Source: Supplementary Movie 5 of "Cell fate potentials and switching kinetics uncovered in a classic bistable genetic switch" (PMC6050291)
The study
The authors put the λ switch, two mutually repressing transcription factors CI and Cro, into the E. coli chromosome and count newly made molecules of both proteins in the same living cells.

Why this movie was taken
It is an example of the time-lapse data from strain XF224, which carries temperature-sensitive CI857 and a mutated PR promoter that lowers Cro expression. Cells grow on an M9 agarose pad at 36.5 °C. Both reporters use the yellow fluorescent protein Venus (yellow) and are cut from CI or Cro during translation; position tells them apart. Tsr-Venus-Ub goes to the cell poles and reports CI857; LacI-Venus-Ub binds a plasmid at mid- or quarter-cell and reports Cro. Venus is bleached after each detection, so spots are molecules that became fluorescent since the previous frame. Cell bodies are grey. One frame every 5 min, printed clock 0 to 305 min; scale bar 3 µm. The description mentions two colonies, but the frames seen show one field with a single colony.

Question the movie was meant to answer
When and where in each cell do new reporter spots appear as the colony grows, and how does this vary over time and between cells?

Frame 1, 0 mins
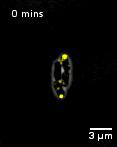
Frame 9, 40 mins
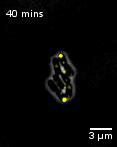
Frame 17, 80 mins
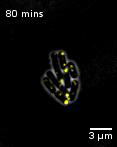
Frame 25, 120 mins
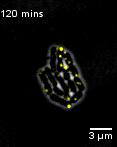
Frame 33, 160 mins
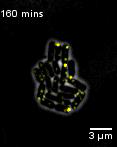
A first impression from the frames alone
Founder outer poles keep relighting while most descendants stay nearly dark. Seen: one strong Tsr-Venus spot at each of two opposite outer ends dominates until about 45 min. The lowermost end stays strong, with brief dips, to about 190 min. Sister cells made by the first divisions show little reporter. Sisters should share cytoplasmic CI857 and mRNA at division, so such a lasting difference is hard to explain by switch state alone. Established: Tsr-Venus recovers faster at old poles after bleaching (PMC5957405). Inference: either CI857 expression is inherited along an old-pole lineage, or the Tsr counter overweights mature poles and makes equal CI857 output look unequal. The second would bias CI857 counts by pole age.

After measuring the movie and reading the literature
Old cell ends keep lighting up unequally
In four hand-picked pairs of neighbouring or sister cells from three movies, one cell end kept collecting the glowing CI reporter while the partner was dark for 25 to about 65 minutes, including in a strain that labels only CI, so the inequality may partly reflect where the reporter gathers and not only what the gene switch is doing; the cause was not tested.

The decisive test, reporter count against pole age over many sister pairs with raw fluorescence, could not be run here. What follows rests on four hand-picked pairs in three movies.

This strain reports new CI857 with Tsr-Venus, a chemoreceptor fusion that gathers at cell ends. The first reader saw two outer ends relight while most descendants stayed dark. The second half fails: yellow per colony area stays roughly flat, and by frames 36-39 the two ends hold only 6-11% of it. There are also at least three starting cells, and the top end cannot be followed securely after about frame 29.

The first half holds. The bottom end is lit in 39 of 39 frames (median 1981, minimum 965), and the two ends hold 35-52% of all yellow in frames 1-11. In all four pairs chosen, one partner is dark while the other is bright. Cell A is dark in 6 of 6 frames. Cell C2 is dark in 5 of 8 and then lights up, which speaks against a lasting difference. The left half in Movie 2 is dark in 12 of 12. The upper box in Movie 4 is dark in 18 of 18, about 14 of them after division.

Movie 2 is strain XF002, with wild-type CI and only the Tsr reporter. The pattern there shows that the temperature-sensitive repressor is not needed, in one founder pair. In Movie 3, with a plasmid-bound reporter, spots look more evenly spread by eye; two attempts to quantify this failed.

The best reading, inferred, is capture of new Tsr by long-lived receptor clusters, published for Tsr-Venus at old poles (PMC5957405). Strict pole age is not the rule: in Movie 2 a new pole becomes bright while an older pole of the adjoining cell stays dark. Incomplete or reversible bleaching and true expression differences are not excluded; XF002 still carries cro.

Whether this biases the paper is untested. Counting uses thresholded, fitted spots, so unclustered Tsr might be missed. Against a large average error, CI means are 42 by position and 49 by whole-cell signal, and XF002 and XF003 intensities agree. No pole-age analysis was found in the passages and figures read; a reviewer's question about daughters was deferred.

Verdict: most likely a new instance of known Tsr biology, with a possible consequence for counting that these display-scaled movies cannot settle.

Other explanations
1. Incomplete or reversible bleaching of a large old-pole stock (about 22% as main cause). For: the most stable protein sits at old poles; yellow fluorescent proteins can recover from dark states (established knowledge); the CI traces in Fig 3b,c start at about 15-23 molecules and decline. Against: bottom pole still 1676-2447 at frames 36-39 after more than 35 imaging rounds; the XF002 pole falls to 1189 and rebounds to 2426 in frames 10-12. Bleaching efficiency was not testable.
2. Real CI expression difference between sisters, bursts or inherited state (about 20%). For: CI output varies (53 +/- 37 per cycle, Supp Fig 15); XF224 switches; C2 turns on later; no diffuse signal is seen in dark cells. Against: the same pattern in XF002, and sisters share cytoplasm at birth. XF002 still carries untagged cro, so a CI-off sister is not excluded.
3. Display scaling, focus or neighbouring-cell overlap (about 8%). For: compression, clipped background, several poles meeting at the top. Against: isolated bottom end here and isolated cells in Movies 2 and 4.

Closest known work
PMC5957405 (opened), the nearest: E. coli Tsr-Venus at low expression, whole-cell bleaching; bright old pole recovers faster, new pole fills by diffusion and capture. Same tag and asymmetry. Left as new: only the extension to unequal reporter between daughters over hours, and the untested suggestion that it biases a CI counter.
PMC6202326 (opened, passages): receptor clusters stay static relative to the local wall for many generations and polar preference follows clustering. Same persistence; no expression reporter.
PMC5364426 (abstract only): clusters are curvature-sensitive.
PMC11578582 (abstract only): old daughters have fewer expressed products, opposite sign.
No paper stating a pole-inheritance bias in Tsr-Venus counting appeared in the searches, which cover open titles and abstracts only.

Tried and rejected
Automatic segmentation to compare dark-cell fraction and spread, XF002 against XF003: 0.54 vs 0.35 and CV 1.41 vs 1.15, but overlays showed fragmented cells and background debris. A stricter version gave 0.51 vs 0.19 and CV 1.10 vs 0.74 but dropped most cells and frames. Both point the expected way and neither is usable; the XF003 contrast is by eye. Even so, the first run scored many XF003 cells as dark, so darkness is not proven specific to Tsr. Strict pole-age rule rejected. Molecule numbers and diffuse pool not measurable from display-scaled pixels.

